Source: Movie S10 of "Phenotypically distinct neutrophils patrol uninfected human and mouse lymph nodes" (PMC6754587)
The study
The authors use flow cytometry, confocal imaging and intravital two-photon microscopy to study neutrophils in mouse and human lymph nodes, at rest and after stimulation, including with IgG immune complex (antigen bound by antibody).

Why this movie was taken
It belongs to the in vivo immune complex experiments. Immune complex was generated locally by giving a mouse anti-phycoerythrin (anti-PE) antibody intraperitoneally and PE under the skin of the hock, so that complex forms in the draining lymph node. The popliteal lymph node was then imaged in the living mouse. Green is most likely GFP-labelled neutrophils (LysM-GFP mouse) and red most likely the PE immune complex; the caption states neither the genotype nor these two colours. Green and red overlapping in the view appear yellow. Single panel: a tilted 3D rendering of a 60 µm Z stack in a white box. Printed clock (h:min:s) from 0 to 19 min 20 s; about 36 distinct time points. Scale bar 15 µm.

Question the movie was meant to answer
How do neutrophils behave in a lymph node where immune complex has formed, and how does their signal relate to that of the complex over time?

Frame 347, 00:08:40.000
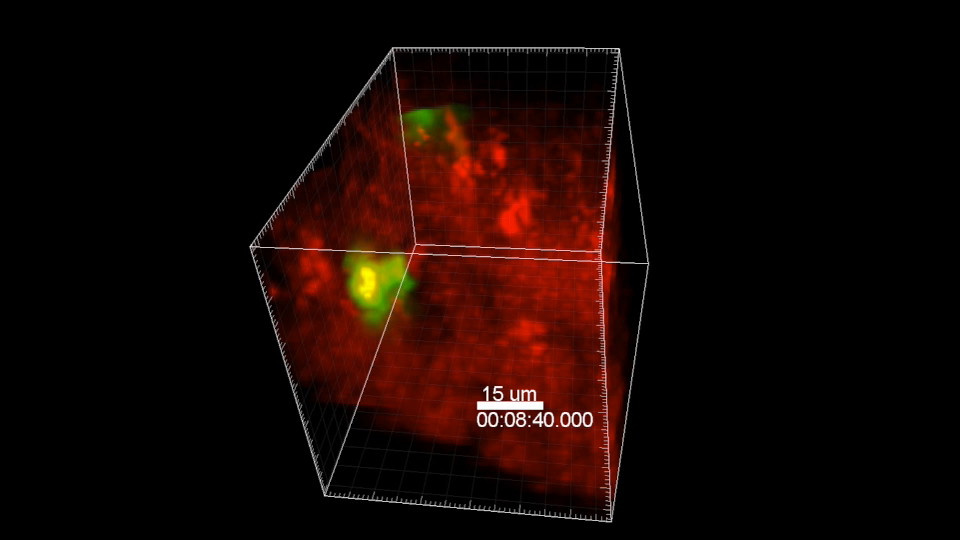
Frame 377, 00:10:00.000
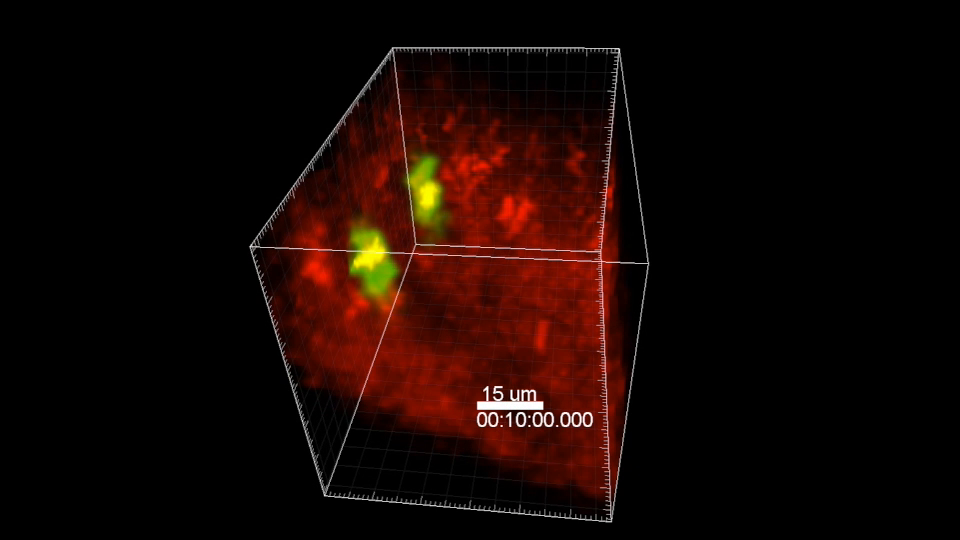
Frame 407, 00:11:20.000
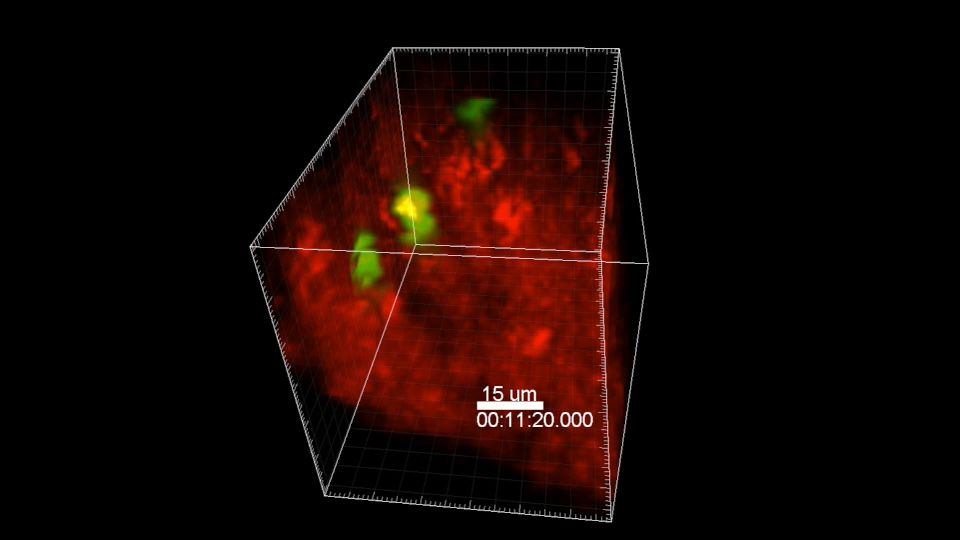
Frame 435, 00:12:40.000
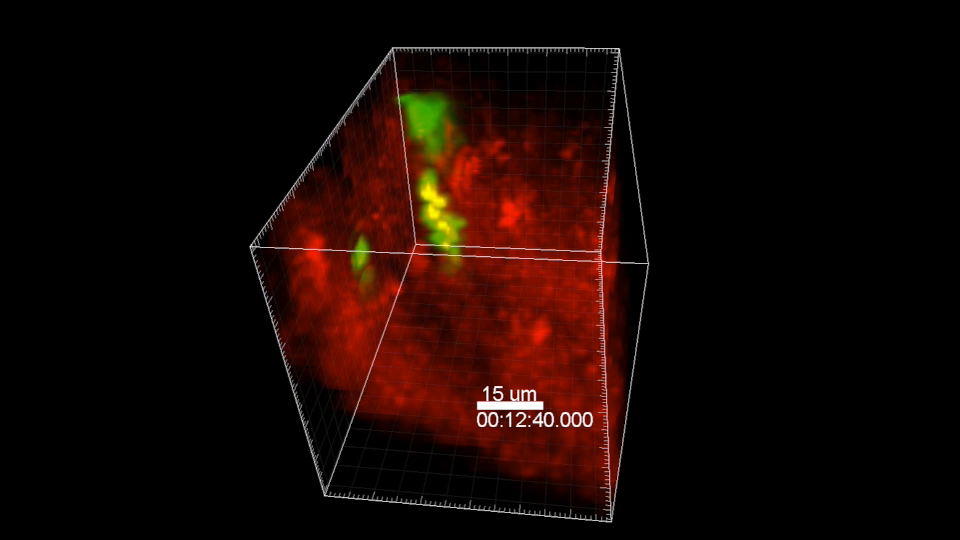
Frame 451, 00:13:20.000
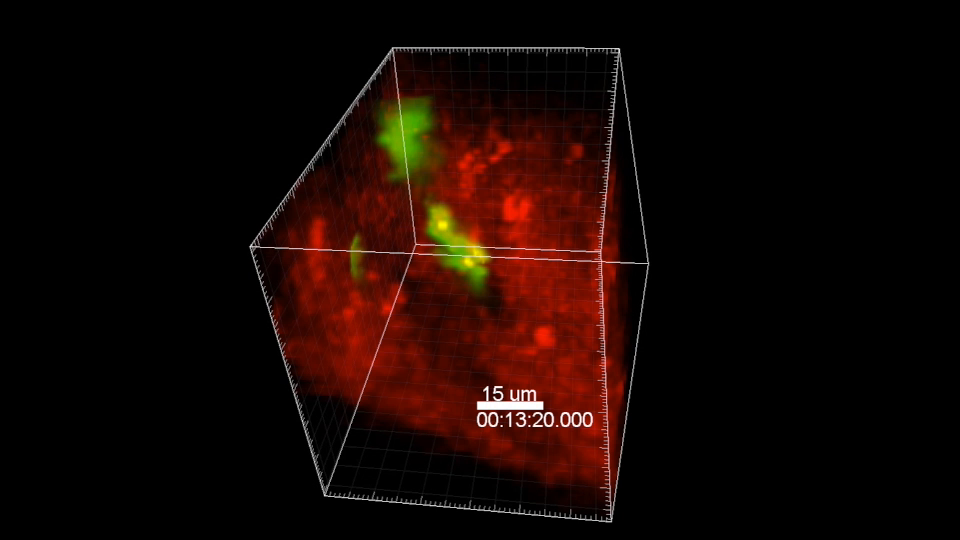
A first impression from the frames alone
Two neutrophil signals pass through nearly the same positions in the same order, about 4 minutes apart. Seen: the second signal is above the branched deposit at 8:00, at the back corner of the volume at 8:40, and descends along that corner at 9:20. The third signal is at about the same three places at 12:00, 12:40 and 13:20, with similar 40 s steps. The two then diverge: the second goes toward the centre, the third toward the side boundary. The notes treated these passages separately. Inference: a shared physical route (sinus, vessel edge or reticular fibre), a fixed attractant source, or a trail left by the first cell could each produce this. Two passages are few, the projection hides depth, and the upper face of the volume clips both cells.

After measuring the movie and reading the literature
Two neutrophils briefly retrace one short path
In a mouse lymph node containing immune complex, one neutrophil passed through almost the same two or three spots that another had used four minutes earlier, but this is one pair of cells that arrived and left by different routes, and chance cannot be excluded.

What cannot be settled comes first. To claim that neutrophils share a route here one would need raw 3D tracks, a label for the structure and more passages. None is available. The one comparison in another movie showed no excess of repeated paths: in the unstimulated node of S2, 2 track pairs against 2.46 expected, in a test that found five planted followers. Within this movie the count is 1 of 3 pairs of cells, once.

The observation itself is there, in projection. At 8:00 and 8:40 the second neutrophil lies within about 1 µm of where the third lies at 12:00 and 12:40; at 9:20 and 13:20 they are about 4 µm apart, one step later about 15 µm. Both are in view together at 11:20 and 12:00, so they are two cells. A 240 s lag fits best. Drift and repeated volumes do not explain it.

Depth is inferred. A perspective camera fitted to the box (0.46 px) agrees with the scale bar. If the flat tops mark the near upper face, both cells lie about 30-40 µm from the back wall; edge contacts give 35-37 µm for the second and about 41 µm for the third. The cells are then not at the back corner, as first described, although the second cell's outline at 9:20 does run close to that line.

The shared stretch is short. The second cell came from the right edge; the third appeared midway at 11:20, and the two left differently. This gives no support to trail following, which remains untested.

The strip lies at the upper edge of the red signal. Random placement in the whole box rarely gives such a match (0.2%), but for cells already moving leftward along the strip it is not rare: 9%, or 12% if any three-point window may match. A common edge or channel (38%) and chance (37%) are therefore nearly equal; a common attraction to the deposit is possible (17%). The cause cannot be told.

The source paper does not report or plot this in the parts read: Fig. 6 and Fig. S7, the two figures of this experiment, show recruitment and uptake, and tracks only for systemic complex. The nearest paper opened, PMC6881817, found no preferred direction outside vessels at 75 min and collective movement later in the popliteal node. A review already describes paths of least resistance and following of pioneers. What is left as new is one pair of cells over two to four samples: real, but small.

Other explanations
1. Chance overlap of two roaming cells, noticed after the fact (about 37%). For: one pair; 2-3 samples; 9-12% under leftward strip motion; no excess in S2. Against: the two closest positions agree to about 1 µm, and free placement in the whole box gives 0.2%.

2. Both drawn to one fixed target, the branched PE deposit or its macrophages (about 17%). For: both pass over or in front of it in projection. Against: neither stops and both move on within 80-120 s; its depth is unknown.

3. Trail or leader-follower signalling (about 5%). For: LTB4 relay and following of pioneer cells are known (PMC9038224). Against: the third cell appears midway rather than at the second's entry and does not cluster with it on the strip. Not tested by any blockade.

4. Projection or clipping artefact (about 3%). Depth is foreshortened to about 1.9 px/µm, so a depth difference could hide. Edge contacts argue against it but assume the clipping face. A duplicated volume is excluded: cell shapes and brightness differ.

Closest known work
Nearest opened: PMC6881817 (passages). Influenza-vaccine neutrophils in the mouse popliteal node: four main directions inside vessels, no preferred direction outside them at 75 min, collective directed migration at about 2 h. Same organ, cell and method; different stimulus; the passages read describe no two-cell path reuse. What is left as new: one pair of cells re-using a short stretch in a PE-complex node.
PMC9038224 (opened; passages): review; neutrophils do not follow predetermined tissue paths but take paths of least resistance, including channels between structures; LTB4 makes distant cells follow pioneers. Covers the mechanisms, not this case.
PMC12140350 (opened; passages): in vitro, pioneer neutrophils open a deformable channel and trailing cells pass faster; not in a node.
PMC8231499 (opened; passages): lymph-delivered neutrophils lie in subcapsular and medullary sinuses and move randomly in the medulla; no PE complex.
PMC7220926 (abstract only): successive neutrophils take alternate capillary branches; the opposite rule.
PMC2933709 (abstract only): reticular network as a lymphocyte pathway.
PMC2569002 (could not be opened).

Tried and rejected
- Looped or repeated volumes: rejected.
- Drift: rejected; deposit shift at most about 7 px. A lower red region gave unreliable drift (a 53 px outlier) and was not used.
- Cells at the back corner, as first described: unlikely; the third extends left of that line at 13:20 (x from 374) and reaches the left upper edge at 14:00. The second cell's left outline at 9:20 does run within about 10 px of the back-corner line, which taken alone would fit a back-corner position; its right-edge contact at 4:00-4:40 argues against it.
- 4-minute cycle: a green signal is at the right edge at 0:00 (617,121) and 4:00 (612,117); it may be one cell, so not counted.
- Later sharing at 16:00-18:00: the third comes near earlier places of the first (367,265 against 369,268), but no three-point path matches.
- S2: no excess. Its linking is crude (median step 1.9 µm per 40 s, partly immobile objects), so only strong following is excluded.
- Rarity: the first strip null (3%) was too favourable; persistent leftward motion gives 9% and a look-elsewhere version 12%.

